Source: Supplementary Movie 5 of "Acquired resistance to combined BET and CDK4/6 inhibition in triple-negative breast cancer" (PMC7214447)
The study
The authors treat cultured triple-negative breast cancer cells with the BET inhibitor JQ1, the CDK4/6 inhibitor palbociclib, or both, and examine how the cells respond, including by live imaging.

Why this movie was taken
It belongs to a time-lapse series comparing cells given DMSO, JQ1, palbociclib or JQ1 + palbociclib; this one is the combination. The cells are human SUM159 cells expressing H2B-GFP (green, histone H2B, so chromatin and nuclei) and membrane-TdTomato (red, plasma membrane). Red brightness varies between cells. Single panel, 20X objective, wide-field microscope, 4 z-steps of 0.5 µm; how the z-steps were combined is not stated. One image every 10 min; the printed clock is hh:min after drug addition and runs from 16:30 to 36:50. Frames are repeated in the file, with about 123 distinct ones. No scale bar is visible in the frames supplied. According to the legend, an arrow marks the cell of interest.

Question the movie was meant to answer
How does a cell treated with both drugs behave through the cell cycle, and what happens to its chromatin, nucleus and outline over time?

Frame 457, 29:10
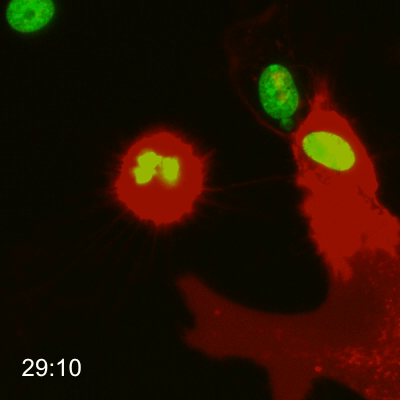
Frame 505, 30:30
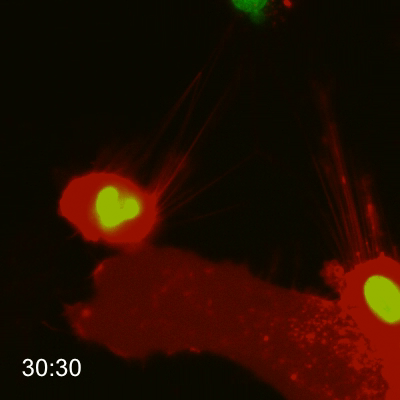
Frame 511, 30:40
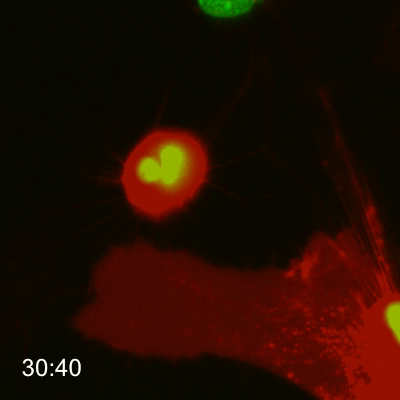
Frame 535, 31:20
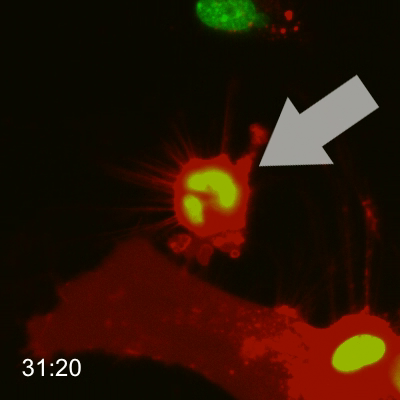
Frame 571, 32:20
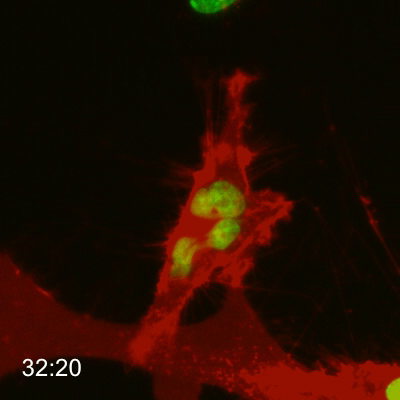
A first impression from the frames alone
Both sister chromatin sets become two-lobed, so the lobing may be set before anaphase. Seen: at 30:20 there are two elongated chromatin masses, yet at 31:30 four smooth lobes lie in a rough two-by-two array, which resolves by 32:10–32:20 into two pairs. Each set therefore probably gave two lobes. Inference: similar lobing of both sisters is easier to explain by a shared earlier cause, such as the notched plate at 29:50, a transient multipolar or pseudobipolar spindle, or merotelic attachments, than by two independent faults in envelope reassembly. Known: extra or unseparated centrosomes can give irregular plates, slow mitosis and lobed nuclei. Spindle poles are not labelled, so two poles cannot be assumed from two chromatin masses. Later squeezing in the contracted cell is an alternative.

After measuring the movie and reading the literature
Both sister chromosome sets re-form as lobed nuclei
In one breast cancer cell given both drugs, the chromosomes split into two similar smooth-edged bars, division then failed, and each bar became a two-lobed nucleus; lobes were first seen about 40 minutes after the split, and their cause was not tested.

The proposed cause cannot be tested here: there is no spindle-pole, kinetochore or envelope label, images are 10 minutes apart, and green is clipped in most of mitosis. What follows concerns one division in one cell.

The combination-treated SUM159 cell forms a compact plate and at 30:10 separates its chromosomes into two similar bars. The furrow regresses and the bars fall back from about 46 to 24 pixels apart in ten minutes. By 31:30 four smooth lobes lie in a two-by-two array.

The reader's pairing holds in 1 of 1 division. Histone signal in the top against the bottom two lobes is 156/153 at 31:30 and stays within 7% to 32:40; the other pairings are unbalanced. A thin chromatin bridge joins the bottom lobes; the top ones are divided by a cleft and soon form one clefted nucleus. So two sister sets gave two lobed nuclei.

The timing inference is not established, and several results go against it. The bars are as compact as DMSO bars, the 29:40 plate is compact, and lobes first appear at 30:50-31:10. The 30:00 cleft may be early anaphase seen obliquely. Because both sets share one cytoplasm, similar lobing does not require a cause before anaphase.

Other movies do not settle it. Both sisters are lobed in 3 of 4 scorable drug-treated divisions (Movies 5, 2, 3; not the Movie 4 neighbour), with unequal lobe numbers in Movie 3, and not lastingly in 1 of 1 DMSO division. A gap in the last plate was measured in 1 of 3 movies, Movie 3 only and at one threshold; the same measure also scores DMSO nuclei after anaphase. In Movie 2 the early plate is irregular, but the last plate and the first bars are compact; a hole follows at 36:50, when its sister still looks like a plain bar, and both are lobed ten minutes later. That shows a smooth bar does not rule out later lobing, not that lobing was set earlier. I put a post-anaphase cause at about 50% and an earlier one at about 40%; the clefted mother nucleus is a minor rival.

The paper prints this cell in Fig 5e with failed cytokinesis marked, and its text describes chromosomes dividing further after anaphase under the single drugs. Misshapen nuclei after missegregation are known, including after palbociclib release. Supplementary PDF pages were not viewed. New here is only the balanced pairing of lobes in one cell: a real observation of a known kind, with modest interest.

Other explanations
1. The reader's idea, a defect fixed before anaphase (ring or notched plate, misattached chromosomes, split or clustered poles), about 40%; poles specifically about 15%, within that. FOR: similar lobing of both sisters; Movie 2 early plate irregular (solidity 0.69-0.79, f61-67); Movie 3 prometaphase ring, dim-centred plate and one set already lobed at 31:50. In Movie 2 at 36:50 one set has a hole while its sister looks like a bar (0.95), and both are lobed 10 min later, so a smooth bar does not exclude later lobing. AGAINST: a gap in the last plate before anaphase was measured in 1 of 3 movies (Movie 3 only, at 1 of 3 thresholds; not Movie 2 or 5). The Movie 2 hole appears after its anaphase begins. The hole measure is not specific: it also finds holes in DMSO telophase/early interphase nuclei (f67-85). Movie 4 sisters differ. The 30:00 V-shaped cleft may be anaphase onset seen obliquely.
2. Inherited from the clefted mother nucleus, about 5%. FOR: cleft at 25:40-28:40, two clumps at 29:10. AGAINST: compact plate by 29:30-29:40.
3. One one-lobed and one three-lobed set, about 3%. FOR: 31:00-31:20 views show one small mass and one large. AGAINST: 70 against 239 in H2B does not fit near-equal bars.
4. Projection or defocus only, about 2%. AGAINST: lobes in focus for hours.

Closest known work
Nearest, opened: PMC7214447 (source). Same cell, multinuclei, failed cytokinesis, and post-anaphase division of chromosomes described for the single drugs. Left as new: only the H2B-balanced pairing of four lobes into two sister sets, in one cell.
PMC8922273 (passages opened): RPE1 cells released from palbociclib missegregate chromosomes and form fragmented nuclei with symmetrical 53BP1 bodies in daughters; same drug class and related outcome, but after drug release, with no lobe pairing.
PMC10822581 (passages opened): toroidal nuclei as a chromosomal-instability marker; related shape, other cells.
Openings only, not opened: PMC12443052 and PMC7701500 (BRD4 and Aurora kinases), PMC5474744 (mitotic delay fragments centrosomes), PMC11602486 (alignment and nucleus formation).

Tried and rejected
Lobes in the anaphase bars by solidity at several thresholds: none, though clipping limits the test. Hole count as a sign of a ring plate: not specific, since DMSO nuclei also score; positive in the last Movie 3 plate at one threshold and in Movie 5 only at 29:20, before the compact plate. All lobe pairings tested. Cell contraction: red area 6,241 px at 30:10, 5,499 at 30:40, 5,044 at 31:00, 8,478 at 31:30; modest and affected by defocus, so squeezing is not excluded. Mother solidity (0.95-0.97) does not capture its cleft, which is reported from images. Movie 6 not scorable. An earlier draft used Movie 2 as evidence against a post-anaphase cause because its daughters were 'well separated'; withdrawn, because its sets touch at 36:50 at the lowest threshold.

